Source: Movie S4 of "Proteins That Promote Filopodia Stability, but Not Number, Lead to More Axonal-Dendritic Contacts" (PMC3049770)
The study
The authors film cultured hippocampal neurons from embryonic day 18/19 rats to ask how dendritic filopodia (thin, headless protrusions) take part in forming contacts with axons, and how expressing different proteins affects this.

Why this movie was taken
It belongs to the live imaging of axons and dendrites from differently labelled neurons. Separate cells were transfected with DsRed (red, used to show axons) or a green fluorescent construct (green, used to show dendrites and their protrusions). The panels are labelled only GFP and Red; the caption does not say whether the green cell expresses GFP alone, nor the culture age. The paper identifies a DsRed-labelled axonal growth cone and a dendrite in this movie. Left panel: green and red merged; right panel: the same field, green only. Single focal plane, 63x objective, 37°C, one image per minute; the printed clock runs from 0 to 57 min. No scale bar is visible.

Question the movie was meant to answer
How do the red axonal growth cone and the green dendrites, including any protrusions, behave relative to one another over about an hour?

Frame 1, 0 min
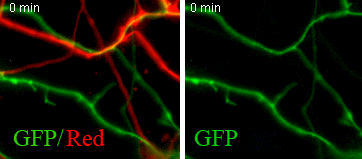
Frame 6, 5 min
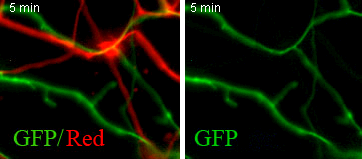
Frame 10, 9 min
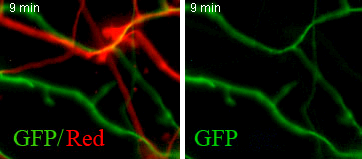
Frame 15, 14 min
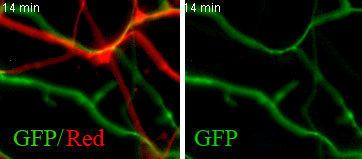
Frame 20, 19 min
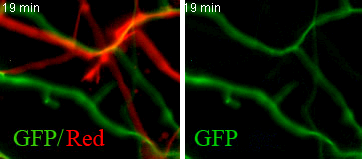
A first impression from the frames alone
Closely spaced axonal swellings become less conspicuous once the cone is on the second dendrite. Seen: several DsRed swellings pass the bend or fork in roughly the first half (frames 1-6, 8-12, 12-15, 19-23, 27-28), only minutes apart. After the cone settles near the lower dendrite they are smaller and rarer (fork at frames 33-34), and the last clear one (frame 54) spreads away from the fork. As cited in the notes, growth-cone-like waves in young hippocampal neurites come only about one to three times an hour, so this is unusually frequent for one axon. Inference: several axons may share the track, or pulsed supply may fall once a new branch holds an adhesive target. The decline could be chance, or sharper focus making swellings look smaller.

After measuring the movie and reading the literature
Axon swellings become rarer as growth cone lands
In this one movie, lumps of axon material that look like small growth cones follow the growing tip closely in the first half hour and then become rarer and smaller; fewer enter from upstream about ten minutes before the tip touches the second dendrite, but near the fork the drop coincides with the touch, so whether touching matters is untested.

What was not testable comes first: there is one axonal track in one movie, DsRed reports volume rather than actin, single axons are not resolved, and no other opened movie has a travelling cone. Cause is therefore open.

A DsRed cone moves along an upper dendrite, leaves at a bend and settles on a second dendrite. About four growth-cone-like swellings follow it up to frame 28: one passes from the right edge to the cone at frames 7-12, one pauses at the fork and moves on at 19-22, and two weaker ones come at 25 and 27. Later there are a side protrusion at the bend, one small swelling at 38-40 and a bright one at 54 that moves away from the bend.

Focus was the main worry. Static axons broaden until frame 29 and sharpen abruptly at 30, consistent with manual focusing. After blurring all frames to equal sharpness, track signal still falls from 991 to 219, and 19 of 29 early but 1 of 29 late frames exceed a middle threshold. Static axons in the same movie show nothing similar. The observation holds, except that frames 33-34 belong to the bend.

Does contact matter? The cone first overlaps the lower dendrite at frame 28 at all six threshold pairs, with near approaches at 23 and 27. The entry branch drops at frame 18, ten minutes earlier; but fork and track drop at frame 28 itself, and the bend is ambiguous. The first measurement speaks against contact as the trigger, the second does not. Material already past the entry may simply have drained, but this is inference. Late swellings also change route at the fork beside an active vertical branch, so several axons may contribute and the early rate cannot be given to one.

The behaviour resembles known actin waves. At frames 23-28 the cone pulls back, then advances and enlarges, once, as described in young hippocampal neurites. Published waves are irregular and come in bouts that wane and return, though usually 1-3 per hour, slower than here.

All offered figures were viewed and none shows this; the text passages searched mention no swellings. I judge it a single further example of a known behaviour, with a link to contact that is neither shown nor excluded. Counts before and after contact in many singly labelled axons, with contact-free controls, are needed.

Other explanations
1. Contact lowers or reroutes the pulse supply (about 12%). For: fork and track change point is frame 28, equal to first overlap; signal keeps falling afterwards. Against: entry branch drops at frame 18; one event, so coincidence cannot be separated from cause.
2. Several axons share the track (about 50% as a contributor; compatible with the best reading and with rival 1). For: two strands left of the fork, change of route at the fork in late frames with an active vertical branch, a second finger along the stalk at 39-44, high event rate. Against: one branched axon with a backward-moving wave would look the same; unresolved.
3. Focus artefact alone (about 3%). For: abrupt refocus at frame 30, two frames after the track change point. Against: survives blur-matching; entry drop occurs while blur is increasing. Saturated pixels limit the blur-matching.
4. Light damage or bleaching (about 10%). For: repeated exposure for an hour. Against: mean red stays 24.8-29.8, cone stays large (320-457 px from frame 30), a new swelling appears at 53-57. Not directly tested.
5. Pure chance in a series with about 4 early and 2-3 late events: not excluded, and it is close to the best reading.

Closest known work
Nearest: PMC5741660 (passages read): rat hippocampal neurons DIV1-2; growth-cone-like waves, median 2-3/h; cone retracts, merges and enlarges about two-fold; wave rate falls and returns over hours; also visible with a membrane dye. Same: shape, merging, pull-back, waning. Differs: 1-2 DIV neurons with a marker; no dendritic target in the passages read. Left as new: only one example in an axon growing along a dendrite, with closer spacing.
PMC4805541 (passages read): 1-2/h, mainly anterograde, transient shaft widening. Differs: before axon specification.
PMC5372798 (passages read): inter-wave interval 27.1 +/- 16.8 min per neurite on 2 um stripes, 13-20 min per cell. Differs: patterned stripes, no targets in passages read.
PMC4529215 (passages read): Wnt3a, a target-derived cue, pauses growth cones within 20 min and later enlarges them; no waves in passages read.
PMC12457675 (opening of abstract only, not opened): actin waves on nanotopography.
No title or opening returned in checks reports wave supply changing with dendrite contact; the search is limited.

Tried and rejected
My first version claimed that the supply falls before contact; the change-point test narrowed this to the entry branch only (1 of 4 regions clearly at frame 18; fork and track at 28; bend ambiguous), so the claim was withdrawn as a general statement. Drift rejected. Focus alone rejected. Bleaching not supported. Static axons in the same movie: temporal variation 0.060 and 0.067 v 0.279 on the track, no pixels above 1.4x median. In that raw, un-blur-matched measure the track decline is smaller, 0.121 to 0.056, because the late frames include the right-branch swellings of 47-57. Circular-shift rank (top of 58) is not a significance test: split chosen after viewing. No micrometre speeds: no scale bar.

